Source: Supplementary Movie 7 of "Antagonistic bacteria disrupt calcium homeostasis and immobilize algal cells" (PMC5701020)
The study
The authors study how the bacterium Pseudomonas protegens interacts with the flagellated unicellular green alga Chlamydomonas reinhardtii. They test what orfamide A, a cyclic lipopeptide secreted by the bacterium, does to this alga and to other flagellate algae.

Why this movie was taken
It is part of a comparison of flagellate species. It shows the marine alga Chlamydomonas sp. SAG 25.89 after treatment; a separate movie shows the same alga before treatment. For this assay, 18 µl of culture (3 × 10^6 cells per ml) was placed as a drop on a glass slide and 2 µl of orfamide A in medium was added, to a final 35 µM. Filming was 30–60 s after addition. No bacteria were added. Single panel, bright-field, greyscale, with no fluorescent marker; cells lie at different depths in the drop, so some are out of focus. Scale bar 100 µm. No clock is printed, and the frame interval is not stated.

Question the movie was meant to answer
How do cells of this marine alga move, if at all, after orfamide A has been added?

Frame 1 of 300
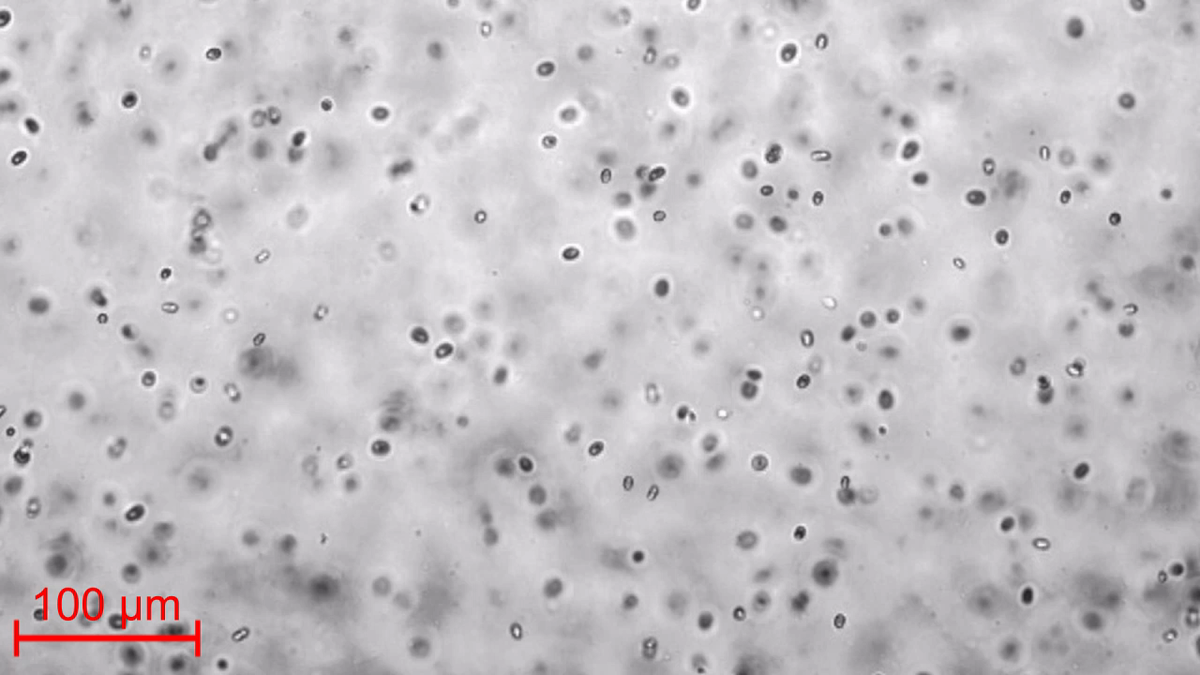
Each cell here is a unicellular marine alga that normally swims by beating two anterior flagella, whose dynein motors slide the axonemal microtubules using ATP. In the related C. reinhardtii, cytosolic and flagellar Ca2+ tune that beat, and a strong Ca2+ rise can stop swimming or make the cell sever its flagella. Orfamide A is amphiphilic, with a fatty-acid tail on a peptide ring, so it probably acts first at the plasma membrane. In C. reinhardtii it is known to raise cytosolic Ca2+ and immobilise cells. The experiment asks whether this marine species is similarly vulnerable or keeps swimming, as it might if its membrane or Ca2+ channels differ.

About half a minute to a minute after the lipopeptide was added, the population is structurally intact at this resolution: compact oval cells, up to about 10 µm long, remain separate and spread through the depth of the drop, with no obvious mass lysis or clumping. Their long axes point in many directions, so no shared heading is evident. Flagella are not resolved, so their presence cannot be judged. A few blurred cells have repeated ghost outlines, perhaps from movement during capture, but one frame cannot separate swimming from drift; displacement of individual cells must decide.

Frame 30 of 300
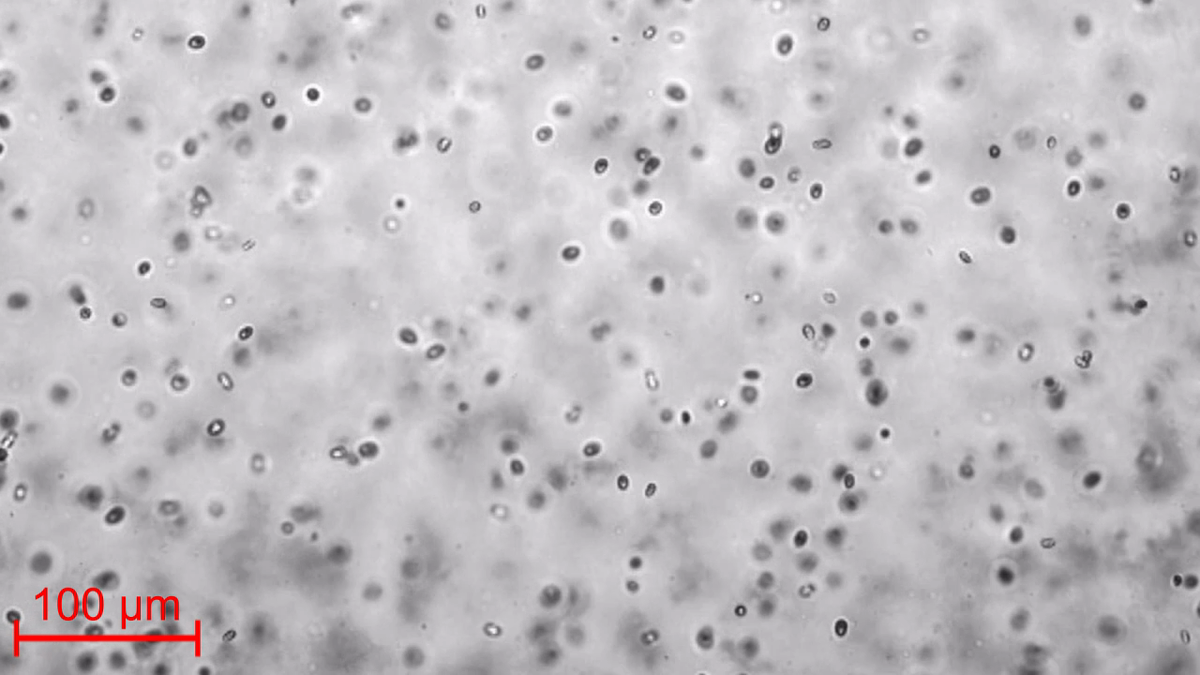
Most cells have lost visible propulsion and are carried by fluid, yet a few still beat their flagella strongly. In focus, neighbours shift together by about 10 µm or less and largely keep their headings, toward the left edge on that side and toward the right on the other, with little motion near the middle. Deeper, blurred cells mostly stream another way, toward the upper edge and slightly right, so layers of fluid slide past one another.

Against this, an elongated cell in the left half turns on the spot until about frame 13, then swims some 170 µm toward the upper left corner by frame 30, passing almost stationary neighbours. A second enters from the lower edge near the midline and covers about 130 µm, and a blurred third travels about 130 µm toward lower right. Starting from rest suggests that the first cell kept its flagella and that its earlier stillness was a pause.

This is a sharp departure from the untreated movie of the same alga, where nearly all in-focus cells swim independently. Widespread immobility fits a membrane or Ca2+ response like that of C. reinhardtii, in which orfamide A also removes flagella (PMC11009677), but stalled and severed flagella look alike here.

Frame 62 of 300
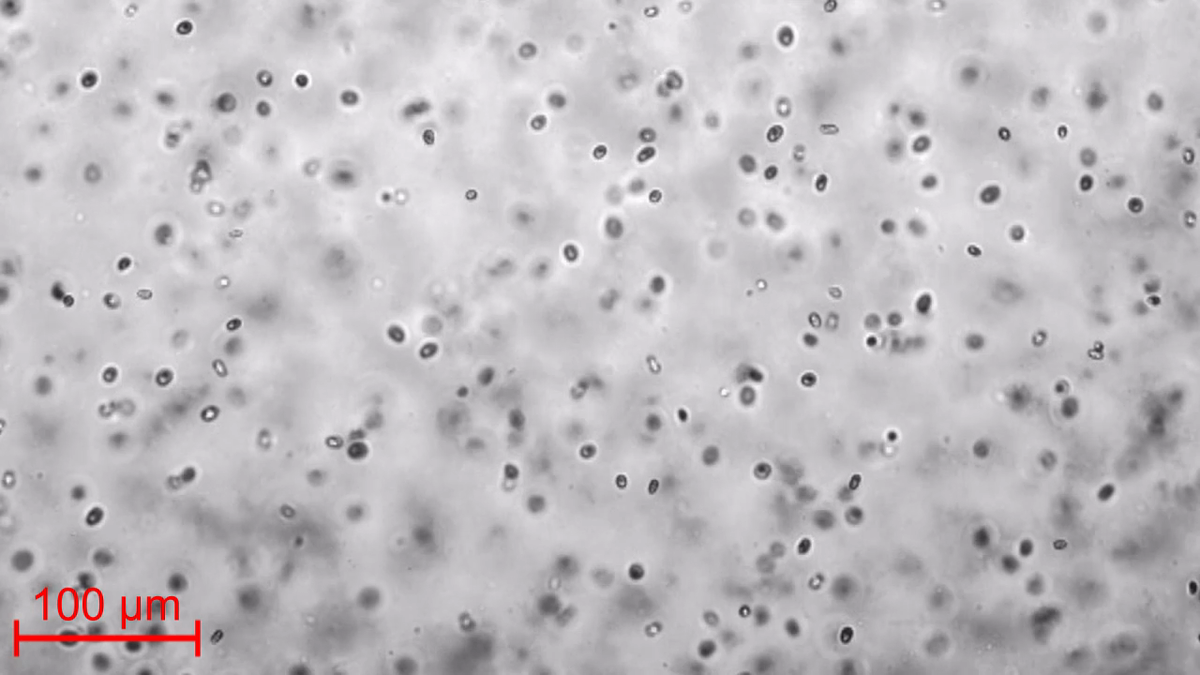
Most cells remain passive, but several still swim fast, so flagellar propulsion is rare and not absent. Deep in the right half, one cell travels about 105 µm inward from the right edge between frames 37 and 53, while another crosses about 90 µm outward between frames 38 and 46. A third, near the middle of that half, climbs well over 100 µm toward the upper edge, and in the upper left a cell runs about 95 µm inward in eight frames. Their opposite headings and speed, up to 10 µm or so per frame, rule out a shared flow.

Right of centre, a dark cell moves more slowly, about 55 µm past almost stationary neighbours, blurring on the way and sharpening again by frame 62. It may swim weakly, though faster flow at another depth could also carry it.

In the focal plane, other neighbours keep their spacing and move only about 4-12 µm, outward from a nearly still centre. Most blurred cells drift together toward the upper edge and slightly right, a separate layer of flow.

Cell outlines persist without obvious bursting, so the loss of motility probably reflects disturbed flagellar or Ca2+ control rather than wholesale lysis; subtler membrane leakage would be invisible here.

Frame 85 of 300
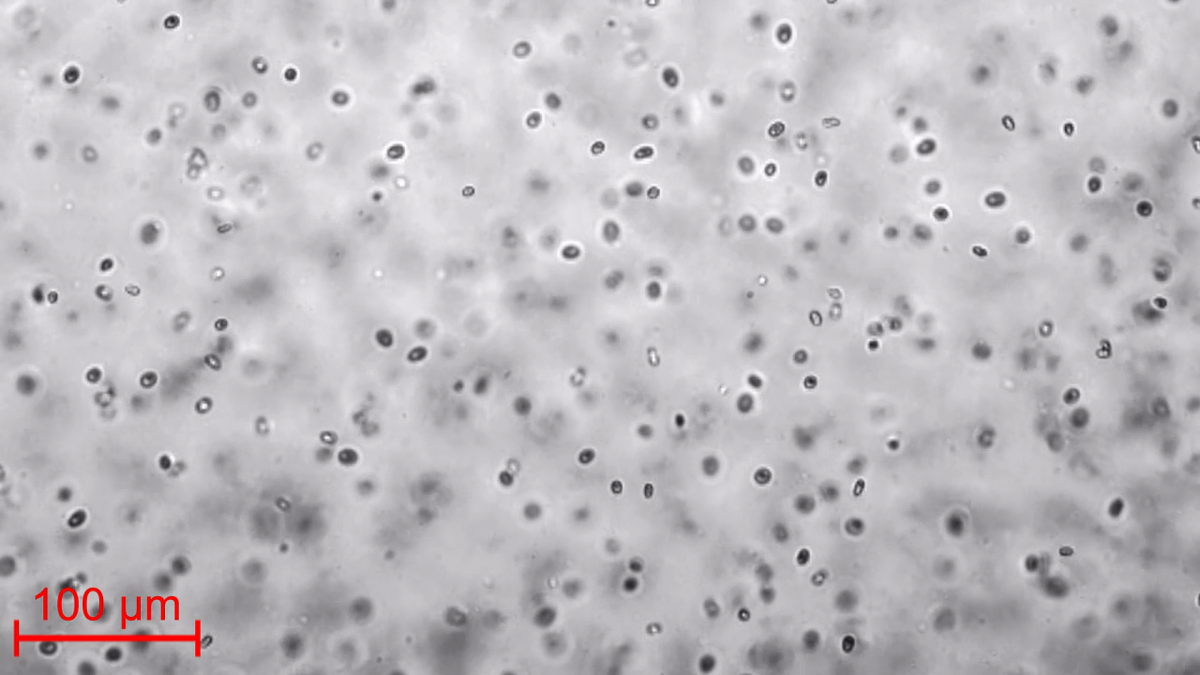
A minority of cells still have working flagella, some of them beating vigorously, although most stay passive. In the upper left, a blurred cell swims off over the upper edge by frame 67. At lower right, another covers about 95 µm toward the lower edge between frames 73 and 82, against the upward stream of the blurred layer. From frame 78 a further cell enters from the right edge and runs about 60 µm inward.

The dark cell right of centre keeps a slower pace, about 50 µm toward the upper edge. It stays sharp beside focal-plane neighbours that move only a few micrometres. Flow at another depth therefore becomes a weaker explanation, though the beat itself is unseen. Left of centre, another cell near the upper edge may travel about 20 µm past slower neighbours.

The other focal-plane cells are still carried outward by up to about 10 µm, now clearly toward the lower edge as well.

Fast, slow and immobile cells thus coexist. Uneven lipopeptide exposure, a different Ca2+ response or partial recovery could each explain this. Low motility before treatment could not, because nearly all in-focus cells swim in the untreated movie.

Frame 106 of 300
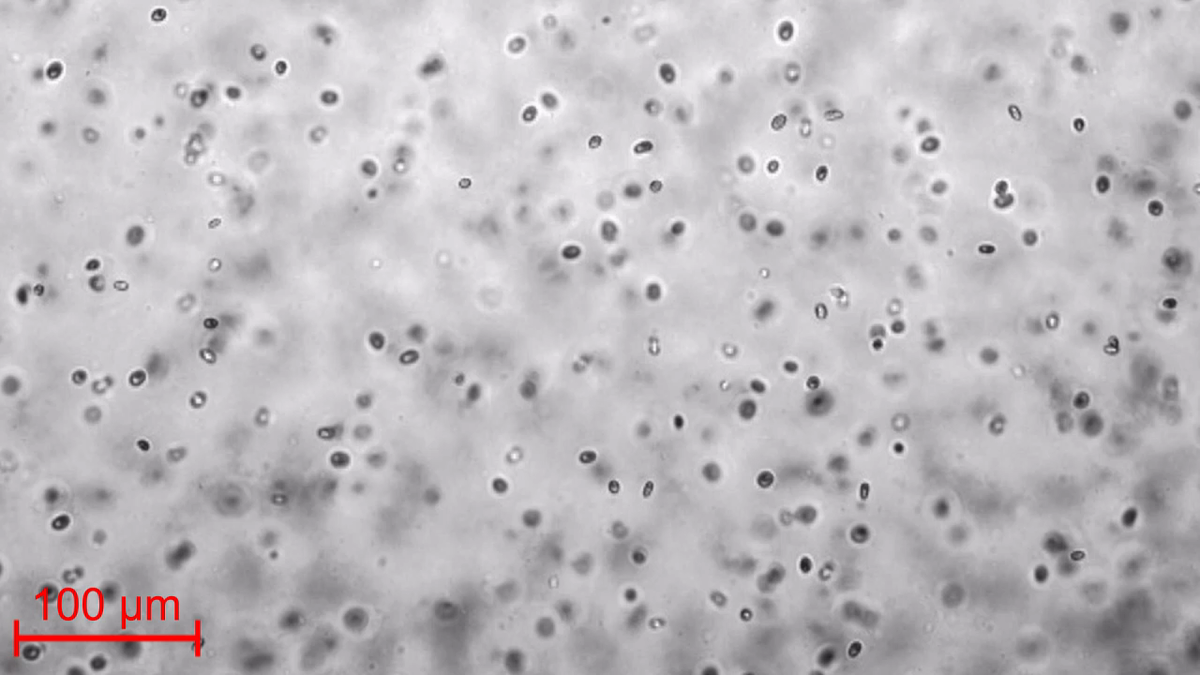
Vigorous and slow swimmers both remain among mostly passive cells. The cell that came in from the right edge keeps running, about 170 µm toward the left and lower edges, dipping out of focus and back. Right of the midline a blurred cell sharpens as it travels about 70 µm inward from frame 93, curving on the way. A pale one beside it heads the opposite way for about 50 µm. Crossing paths like these need propulsion by each cell.

The slower dark cell right of centre covers about 35 µm outward between frames 85 and 99 while staying sharp, whereas the cells around it move only a few micrometres. It then rests beside an oval neighbour, and the two drift together to frame 106. The halt could mean mechanical obstruction, adhesion, an ordinary pause or a late loss of beating under orfamide A. The pair may only overlap in projection, and a few frames cannot tell these apart.

Left of centre, a cell near the upper edge travels about 17 µm outward and slightly downward, against its neighbours' upward drift, so weak propulsion is possible there too. Cell outlines persist, still without visible lysis.

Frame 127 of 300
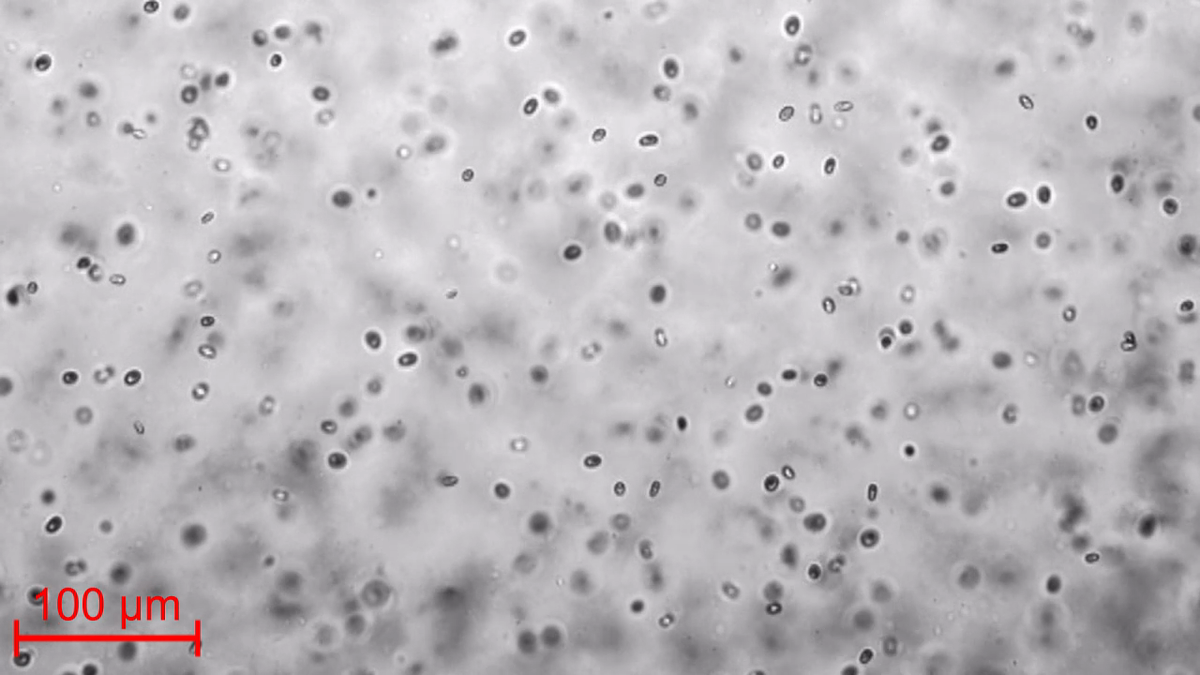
Several cells swim strongly at once, the clearest sign yet that flagella still drive part of this population. The cell from the right edge crosses about 200 µm more toward the left, returning to sharp focus as it passes the midline. Another descends about 115 µm from the upper edge near the midline, and a small one swims about 125 µm toward the left across the middle of the field. Focal-plane neighbours move only 5 µm or so.

One swimmer right of the midline stops. It covers about 70 µm by frame 118, reaches a darker cell and stays beside it to frame 127. Contact or obstruction, a normal pause or a Ca2+-triggered arrest could each explain the halt.

Farther right, the earlier pair separates, so that apparent stop was not lasting adhesion. From about frame 113 the rounder cell, probably the slow swimmer, moves about 20 µm outward while its oval neighbour travels only about 8 µm. Left of centre, the slow cell near the upper edge goes on about 20 µm outward and downward while nearby sharp cells drift upward.

Most sharp cells still spread passively from the quiet centre, so orfamide A appears to have affected the population incompletely or unevenly.

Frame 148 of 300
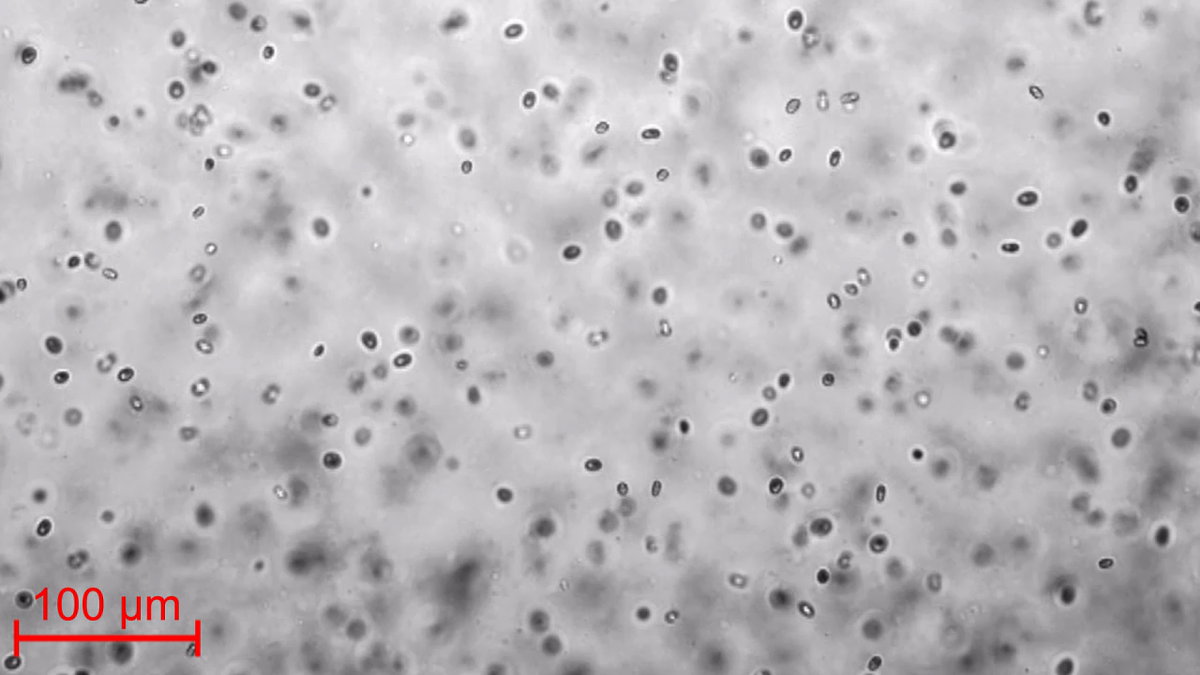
Flagella still beat strongly in some cells, and at least two swimmers stop without losing their intact shape. In the left half the long-distance swimmer stays in focus while covering about 230 µm by frame 148, curving gradually past neighbours that move only a few micrometres, and nears the left edge.

Above its path, the small cell swims steadily for about 75 µm, slips past a larger cell, then stops by frame 141 and only turns in place to frame 148. Nothing visible blocks it, so its own beat probably ceased or became ineffective, unlike the earlier halts beside other cells. In the upper left, a pale cell runs inward until about frame 132 and then likewise stays in one spot, changing its profile. A Ca2+-triggered arrest or flagellar shedding could explain such stops, but so could a normal pause or contact with the glass.

Right of the midline, the cell that came down from the upper edge goes on about 75 µm before blurring out of focus.

Most other sharp cells still drift outward by roughly 10 µm or less, remaining intact. Vigorous swimmers therefore persist among apparently passive cells, most simply because the drug acted unevenly, since nearly all cells swim in the untreated movie.

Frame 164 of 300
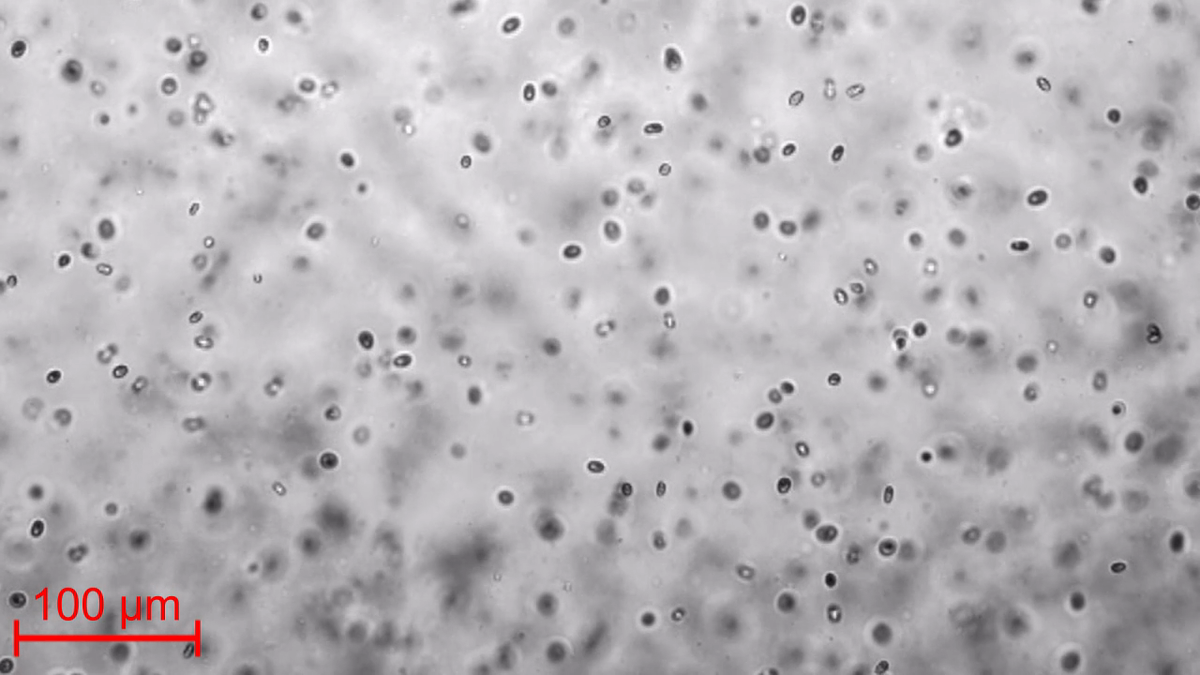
Two cells that had stopped begin swimming again, so stillness under orfamide A can be a reversible pause. The small cell left of centre leaves its spot at about frame 152 and travels about 50 µm toward the upper left by frame 164, turning as it goes. In the upper left, the cell that had been turning in place sets off at about the same time and runs about 75 µm toward the midline, then slows sharply near frame 162. Both must have kept functional flagella, because no regrowth could be completed in so few frames if filming is anywhere near normal speed. Whether the pauses came from Ca2+ or from ordinary behaviour is unknown.

The long-distance swimmer leaves over the left edge by frame 152 without slowing.

Elsewhere movement is weaker. In the upper right, a dark cell moves about 22 µm outward and downward past neighbours drifting about 6 µm. At lower right, one cell glides about 33 µm toward the upper edge and outward. That is the direction of the blurred layer's stream but about three times its usual speed, so weak swimming and faster local flow both remain possible.

Most cells stay passive and look intact.

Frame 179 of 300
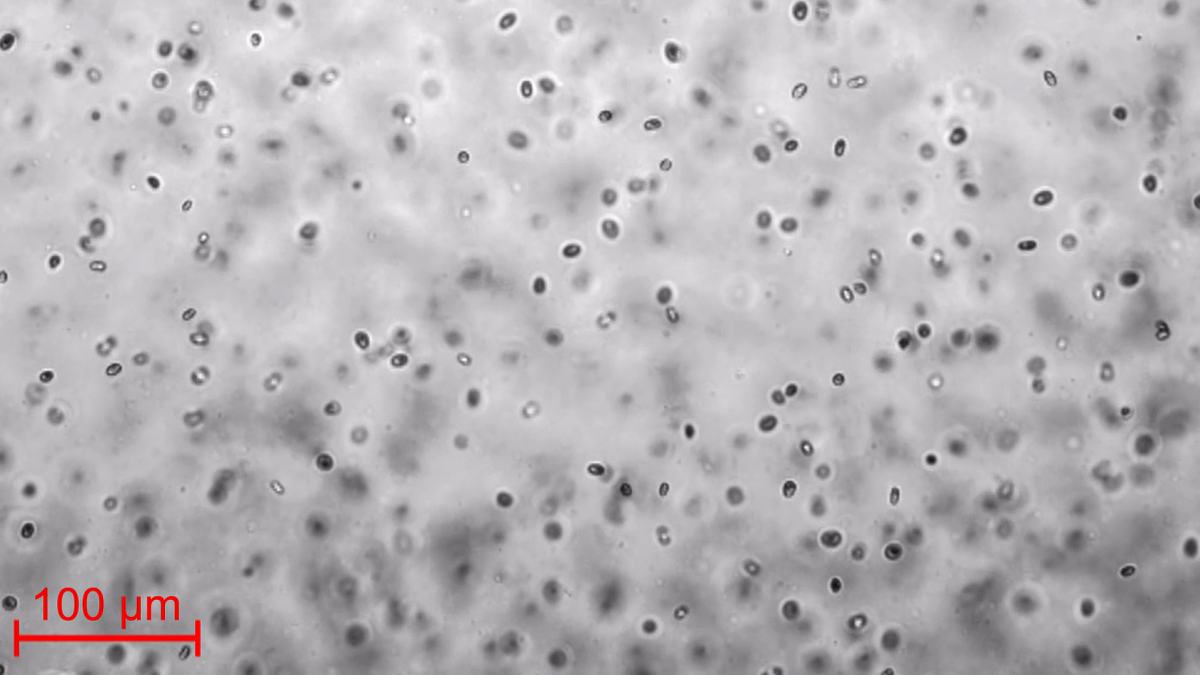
The restarted cell shows that recovery can be full-strength swimming, while most of the population remains passive. The small swimmer left of centre speeds up, covers about 80 µm toward the upper left by frame 175, passes close to several still cells, then stops again to frame 179. Stop-and-go of this kind points to a beat that switches off and on, with flagella kept.

Other cells swim too. A blurred one enters from the right edge and runs about 95 µm inward. Left of the midline, one cell climbs about 70 µm on a curved path and comes into focus, and another, blurred, rises about 80 µm beside it. The cell that had slowed in the upper left slips out of focus and cannot be followed.

Slower movement also persists. The lower-right glider goes on about 30 µm toward the upper edge and outward, along the blurred layer's stream but faster. In the right half, a dark cell, probably the one seen before, travels about 18 µm outward and downward as its profile rotates, so weak propulsion remains likely.

Cells look intact. Such a mixture fits uneven or intermittent impairment.

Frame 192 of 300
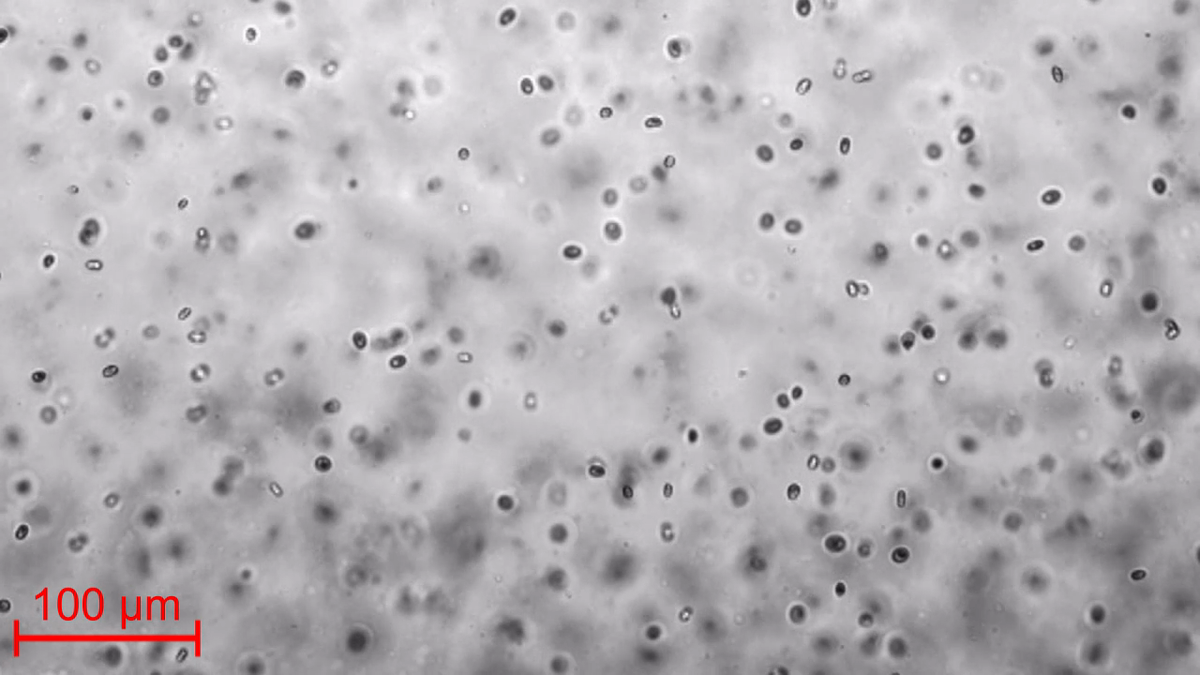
At least three cells swim vigorously in different directions, though most remain passive. Left of the midline, the cell that came into focus covers about 80 µm toward the upper edge and then the left, staying sharp until about frame 188, and is almost halted and blurring by frame 192. In the upper left, the small stop-and-go cell leaves its second pause and heads about 45 µm toward the left edge.

At lower right, the blurred cell that came from the right edge passes the slow glider, travels about 70 µm inward and toward the upper edge by frame 188, then slows sharply and barely moves by frame 192. Its pace far exceeds the flow around it. An ordinary pause, a turn along the viewing axis or a Ca2+-dependent arrest could explain either slowdown.

The slow glider meanwhile continues about 27 µm upward and outward at its earlier pace, losing focus. In the upper right, the rotating dark cell advances about 17 µm outward and downward while its neighbours drift 5–6 µm, which supports sustained weak propulsion. Cells still look intact.

